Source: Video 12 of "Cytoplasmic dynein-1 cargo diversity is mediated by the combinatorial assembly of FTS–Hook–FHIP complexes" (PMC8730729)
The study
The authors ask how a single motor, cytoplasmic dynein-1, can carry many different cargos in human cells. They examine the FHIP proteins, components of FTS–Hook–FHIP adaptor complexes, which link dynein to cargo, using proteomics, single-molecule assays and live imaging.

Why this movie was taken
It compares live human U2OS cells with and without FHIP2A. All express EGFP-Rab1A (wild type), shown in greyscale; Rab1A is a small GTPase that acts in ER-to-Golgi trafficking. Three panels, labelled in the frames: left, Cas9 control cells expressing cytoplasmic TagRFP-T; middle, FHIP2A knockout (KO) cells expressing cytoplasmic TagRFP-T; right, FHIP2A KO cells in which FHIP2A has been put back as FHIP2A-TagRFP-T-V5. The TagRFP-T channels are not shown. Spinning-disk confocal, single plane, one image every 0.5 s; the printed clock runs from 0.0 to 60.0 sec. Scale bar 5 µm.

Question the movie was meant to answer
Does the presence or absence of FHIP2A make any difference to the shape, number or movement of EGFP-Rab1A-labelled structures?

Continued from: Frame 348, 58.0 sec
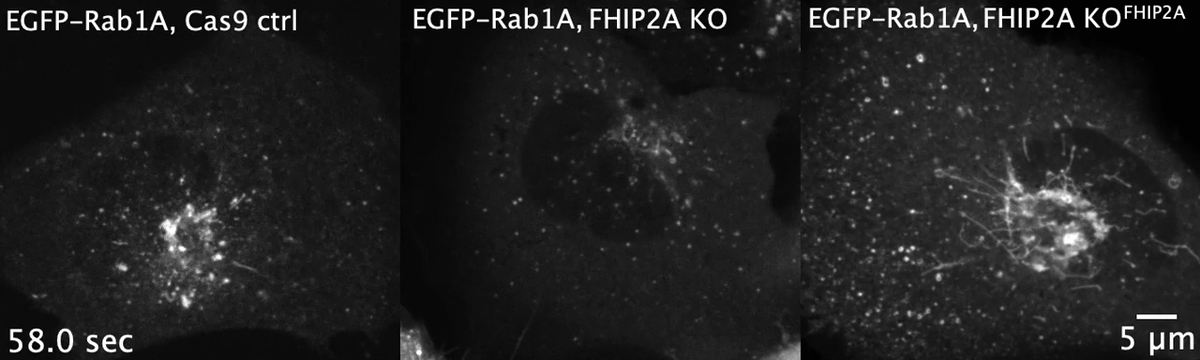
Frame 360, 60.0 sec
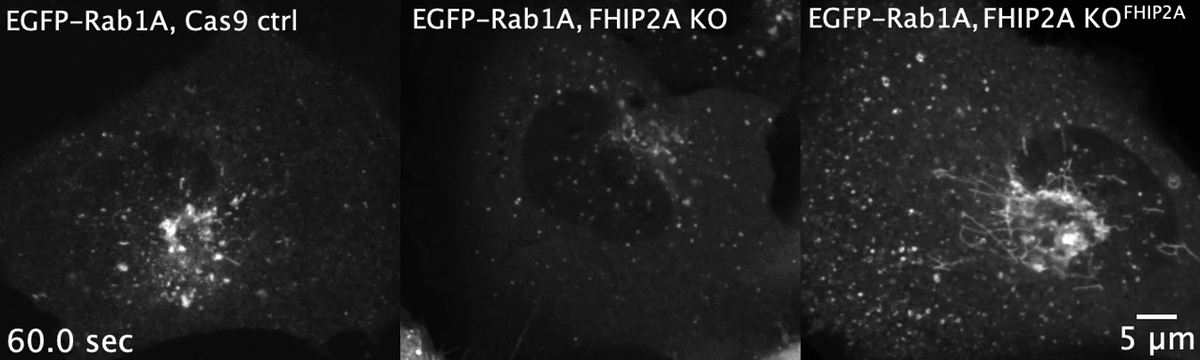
Rab1A membranes in the cell given FHIP2A back are still breaking and making links as the movie ends. Over the nucleus, the process joining a punctum to the branched Golgi membrane breaks by about 58.5–59 s; a short piece stays on the Golgi side and the punctum remains, as fission of a stretched neck would leave them, though thinning is possible. On the side away from the nucleus, a fine Golgi process and a hooked tubule now form one continuous arc, a contact without proof of fusion. The forked tubule splays again at its outer end by 59.5 s, while the straight strands around it stay taut.

The control's tubule beside its Golgi shifts to the Golgi edge and shortens, and most knockout central puncta hold position. Over the minute, FHIP2A add-back accompanies abundant, dynamic tubules, and the knockout a loose but still juxtanuclear cluster with few, short ones. Directed movement is not lost, however: puncta in all three cells move similarly little over 5 s (medians 0.16–0.19 µm), and the knockout made inward and outward runs. FHIP2A therefore goes here with the amount and length of Rab1A tubules. The movie does not show that it couples them to dynein, with one cell per condition, an unlabelled motor and probable overexpression.

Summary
Rab1A on ER–Golgi membranes recruits effectors, and microtubule motors pull these membranes into tubules and carriers. FHIP2A is a proposed link from Rab1A membranes to dynein. The control keeps a compact juxtanuclear Golgi with short edge tubules by 7 s and sends 2–3 µm tubules on long trips: outward across the nucleus at about 1.2 µm/s (33.5–39 s), along the periphery (36–46 s), and back inward at 1.6–1.8 µm/s (48.5–53 s). The knockout keeps a dim, loose juxtanuclear group of puncta with few, short tubules, but a few puncta run 2.5–3 µm and one tubule slides toward the cluster at about 1.4 µm/s (46.5–48.5 s). The cell given FHIP2A back has a ring-like Golgi with long, often branched tubules throughout. These slide inward (about 2 µm by 4 s), stretch from nearly stationary vesicles (8–15 s), slacken (16–21 s), grow toward the Golgi (19–31.5 s), branch (42–44.5 s), regrow from 50 s and extend outward by 58 s. A vesicle still until 28 s moves inward at about 0.75 µm/s. Dynein probably drives inward and kinesin outward travel, but neither is labelled.

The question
Partly. Shape and tubule number differ: the add-back cell has far more and longer tubules (about 17 tubular objects per frame, against 3 in the control and 2 in the knockout, and still about 7 when dimmed to knockout contrast). Control and knockout differ less, and brightness may add to that gap. Movement does not show a knockout defect: 5 s displacements of puncta are alike (medians 0.16, 0.19 and 0.17 µm for control, knockout and add-back), directed runs occur in all three (25, 35 and 33), and the longest tubule journeys are in the control. The number of detected puncta shows no clear loss in the knockout. Companion movies urge caution: otherwise unmodified U2OS cells can also show loose Rab1A puncta with few tubules, and another add-back cell lacks the ring-like Golgi. With one main cell per condition, probable overexpression, differing EGFP-Rab1A levels and one focal plane, the movie cannot establish cause.

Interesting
1. Some Rab1A tubules pull from nearly stationary vesicles; one moves less than 1 µm all minute despite repeated slackening and regrowth, while another is released after 28 s. GFP-Rab1 tubules elsewhere protrude from rather stationary pre-Golgi vacuoles and move stop-and-go between ER exit sites [PMC6182704]. I am fairly sure of the anchoring, not of its mechanism. Image ER exit sites, microtubules and p115 or GM130 together, then deplete each tether.

2. FHIP2A add-back goes with more tubules rather than faster or only inward transport (40 and 58 s). FHIP2A may help tubules form or last, or shift the balance of motors. More tubules need not mean more dynein: dynein depletion itself caused tubulation of ER-to-Golgi carriers [PMC4021352]. The excess in this cell is clear; its cause is a guess. Titrate FHIP2A, inhibit dynein acutely, deplete kinesin-1, and track direction on labelled microtubules.

3. Knockout Rab1A membranes remain juxtanuclear and still make directed runs. Golgin-160, which recruits dynein to Golgi membranes [PMC4620150], or other adaptors may suffice, or this cell may simply express less EGFP-Rab1A. I am confident of the position and the runs, less so of the scattering. Tag endogenous Rab1A, measure Golgi spread and run frequency in many cells, and remove golgin-160 or other FHIP proteins alongside FHIP2A.

